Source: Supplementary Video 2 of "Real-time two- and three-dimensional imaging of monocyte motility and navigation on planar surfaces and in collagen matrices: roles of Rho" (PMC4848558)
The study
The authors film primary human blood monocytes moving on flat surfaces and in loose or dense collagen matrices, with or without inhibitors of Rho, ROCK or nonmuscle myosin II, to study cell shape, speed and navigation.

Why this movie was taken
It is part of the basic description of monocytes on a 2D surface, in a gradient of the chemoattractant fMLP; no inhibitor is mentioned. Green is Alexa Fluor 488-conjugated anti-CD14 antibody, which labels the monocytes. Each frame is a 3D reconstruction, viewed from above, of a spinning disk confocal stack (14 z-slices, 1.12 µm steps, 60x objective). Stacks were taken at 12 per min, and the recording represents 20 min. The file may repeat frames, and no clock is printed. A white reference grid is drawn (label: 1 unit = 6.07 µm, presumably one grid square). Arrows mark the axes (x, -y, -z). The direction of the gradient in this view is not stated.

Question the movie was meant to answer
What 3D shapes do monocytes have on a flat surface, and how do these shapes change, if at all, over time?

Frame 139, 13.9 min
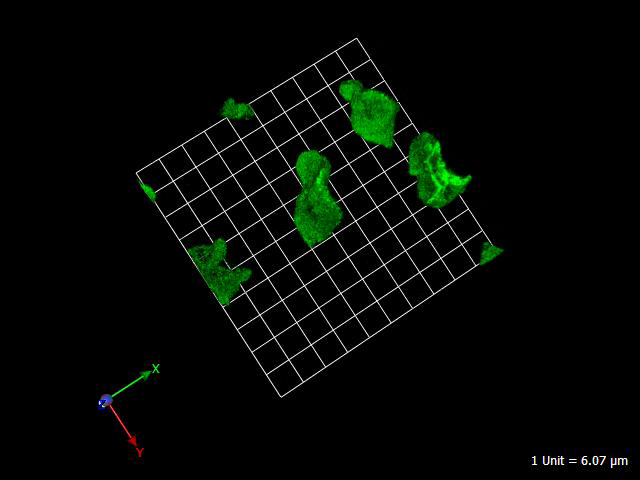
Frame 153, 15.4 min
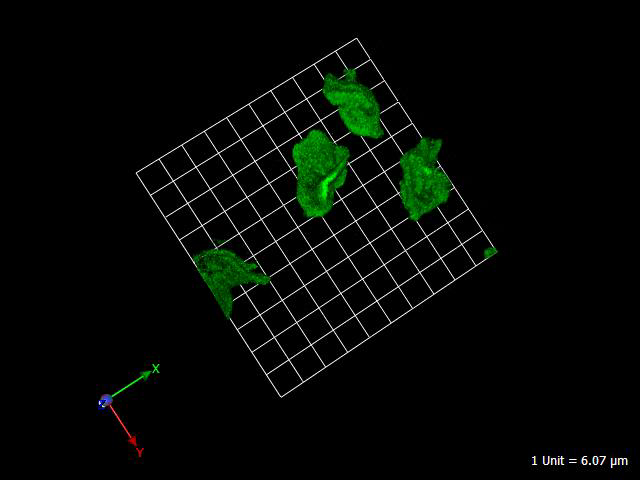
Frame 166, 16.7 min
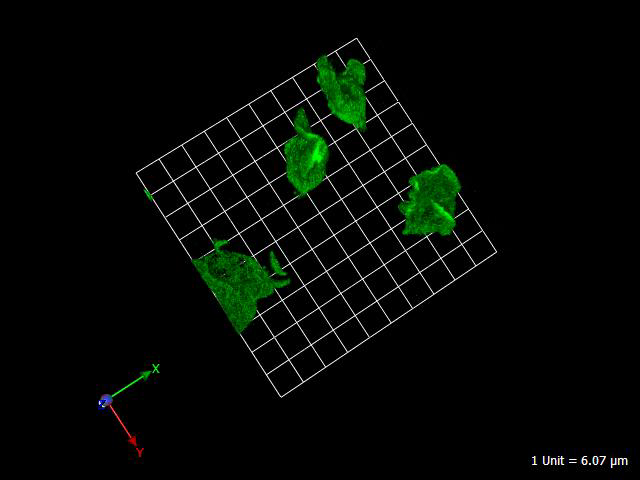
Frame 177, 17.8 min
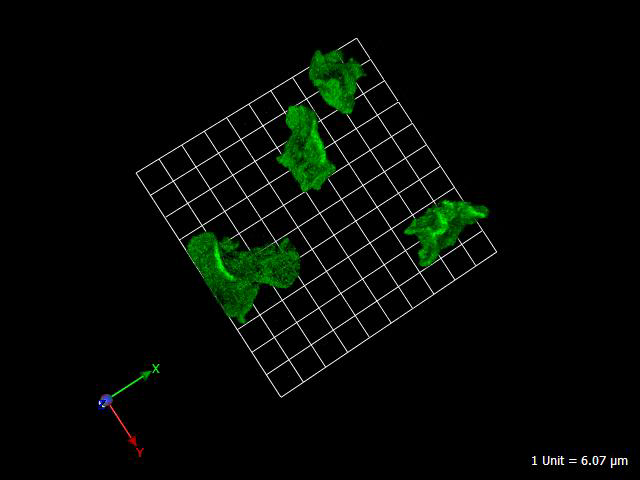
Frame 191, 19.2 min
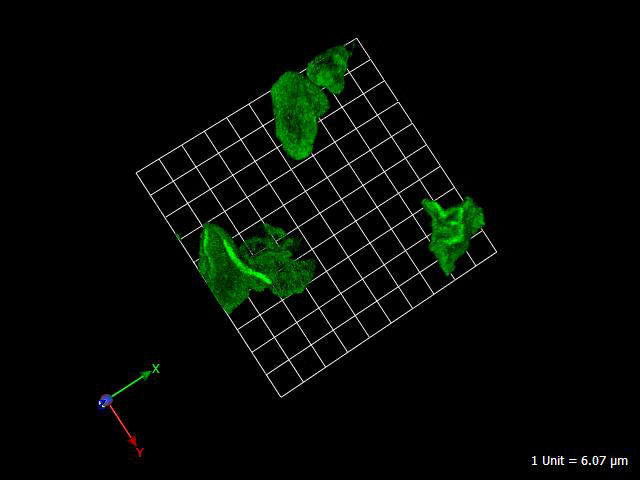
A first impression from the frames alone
The waist seems fixed to the substrate while the cell passes through it, in two episodes. Seen, judged by eye against the grid: from about 13.6 to 15.4 min the concave waist stays within roughly 1-2 µm while front and rear both advance several micrometres. From about 17.7 to 18.8 min a new waist again stays nearly level while the front gains about 5 µm and the rear advances about as much. The front lobe swells beyond the waist and the body drains through it. Known: constriction rings that stay put as the cell body passes have been described in crawling lymphocytes. Inference: a local actomyosin constriction or ring of adhesions may be anchored here on an open flat surface, with no pore to impose it. The notes treat the waist only as a passing shape.

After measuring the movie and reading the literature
Monocyte's waist stays put while its body passes
In one crawling human monocyte, twice, the narrow place between front lobe and body stayed within about 2 µm of one spot while the cell moved about 7 µm past it; the cause is untested, and most simply part of the outline stays where it was laid down, with no special ring needed.

What could not be tested comes first. No movie here shows myosin, actin, adhesions or the bare glass, and the ROCK-inhibitor and dense-collagen movies are sampled too coarsely. The cause is therefore inferred.

A crawling monocyte puts out a front lobe, fills it and pulls up its rear. Does the narrow waist between lobe and body travel with the cell or stay on the glass? I removed repeated frames, outlined the pale cell and measured its width along its path. In 2 of 2 episodes, in one cell, the waist stays. In frames 136-150 it lies between 25.0 and 26.9 µm while the centroid advances 7.2 µm; in frames 172-188 between 38.9 and 40.8 µm while the centroid advances 7.4 µm. Its scatter is 0.7-0.9 µm against the grid and 2.3-3.4 µm against the centroid. The area share ahead of it rises from 0.25 to 0.68 and from 0.14 to 0.61. By the paper's figure times each episode took about half a minute.

Several measurements narrow this. Before episode 1 the left notch moved with the cell. Later only the right notch held; in episode 2 only the left did, and it moved on at the end. The waist widens from 4-5 to 9-10 µm. These results speak against a ring that grips the cell all round.

Other parts of the outline also lag behind the cell, by half its speed or more, and the waist lies near an earlier stalled front after 2 of 3 stalls; the third left none. The simplest reading, about 60%, is that a flank of the new lobe stays where it was laid down and the body follows. A bright fold along the right notch may shape the silhouette in episode 1, and the paper warns that sheets often stand off the glass. In episode 2 the waist is steadier than the bulges, so extra anchorage remains possible.

Repeat evidence is thin: in Video 3, 1 of 3 cells could be measured, and its notch held for one stretch and moved in another.

The source paper shows this experiment in Fig. 3, up to a time before the episodes, and I found no waist described. In Dictyostelium, outline features at the sides of adherent cells are known to stay fixed on the surface (PMC3305346). What is left as new is one human monocyte in which a waist behaves similarly.

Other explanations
1. Anchored actomyosin or adhesion ring (about 10%). For: narrow and fixed in 2 of 2 episodes; steadier than the bulges in episode 2. Against: fixed mainly on one side in each episode, widens steadily, no encircling bright band seen. Untested: no myosin, actin or adhesion label.
2. Folded or upturned sheet making a silhouette notch (about 25%, likely contributes in episode 1). For: a bright curved ridge lies along the right notch in frames 139-153, and only the right notch remains from frame 145; the paper says sheets rise, reorient and mostly touch only at their lower edges. Against: the left notch of episode 2 has no such ridge in frames 177-183. Untested: the movie gives no side view.
3. Obstacle or non-adhesive patch on the glass (about 4%). For: bare glass cannot be seen. Against: two sites about 14 µm apart, both widening.
4. Measurement or drift artefact (about 1%). For: the drawn grid cannot report stage drift. Against: by eye, other cells move in different directions (not measured); repeats were removed and thresholds agree.

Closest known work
PMC3305346 (opened), Cell Shape Dynamics: From Waves to Migration, 2012. Same: on the sides of adherent crawling cells, high-curvature features are stationary on the surface while the cell moves, and the outline records past protrusion. Differs: Dictyostelium, 26 cells averaged, with contact imaging; here one human monocyte, a concave waist, no contact imaging. What is left as new: only the case (a monocyte waist held for 25-30 s while the cell passes). PMC4848558 (source, opened): same cells, no waist tracking. The lymphocyte constriction ring named by the first reader is a recalled lead; searches found no open paper on it. PMC9614430 and PMC4328143: seen as search results only, about amoeboid motion and contractility in general.

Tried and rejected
Video 3's bottom cell: waist present (frames 129-143) but the cell hardly translates. Row-width tracking of Video 3's top and middle cells failed because they touch or lie obliquely; notch tracking used for the top cell, with a mixed result. Dense collagen (Video 13) as positive control and ROCK-inhibited cell (Video 9) as mechanism test: about 2 min sampling. A 16 s per picture clock was rejected for about 5 s. Frames 191-199 not used: the cell merges with its neighbour in the segmentation. A symmetric, two-sided fixed waist was rejected: fixity is mostly one-sided.

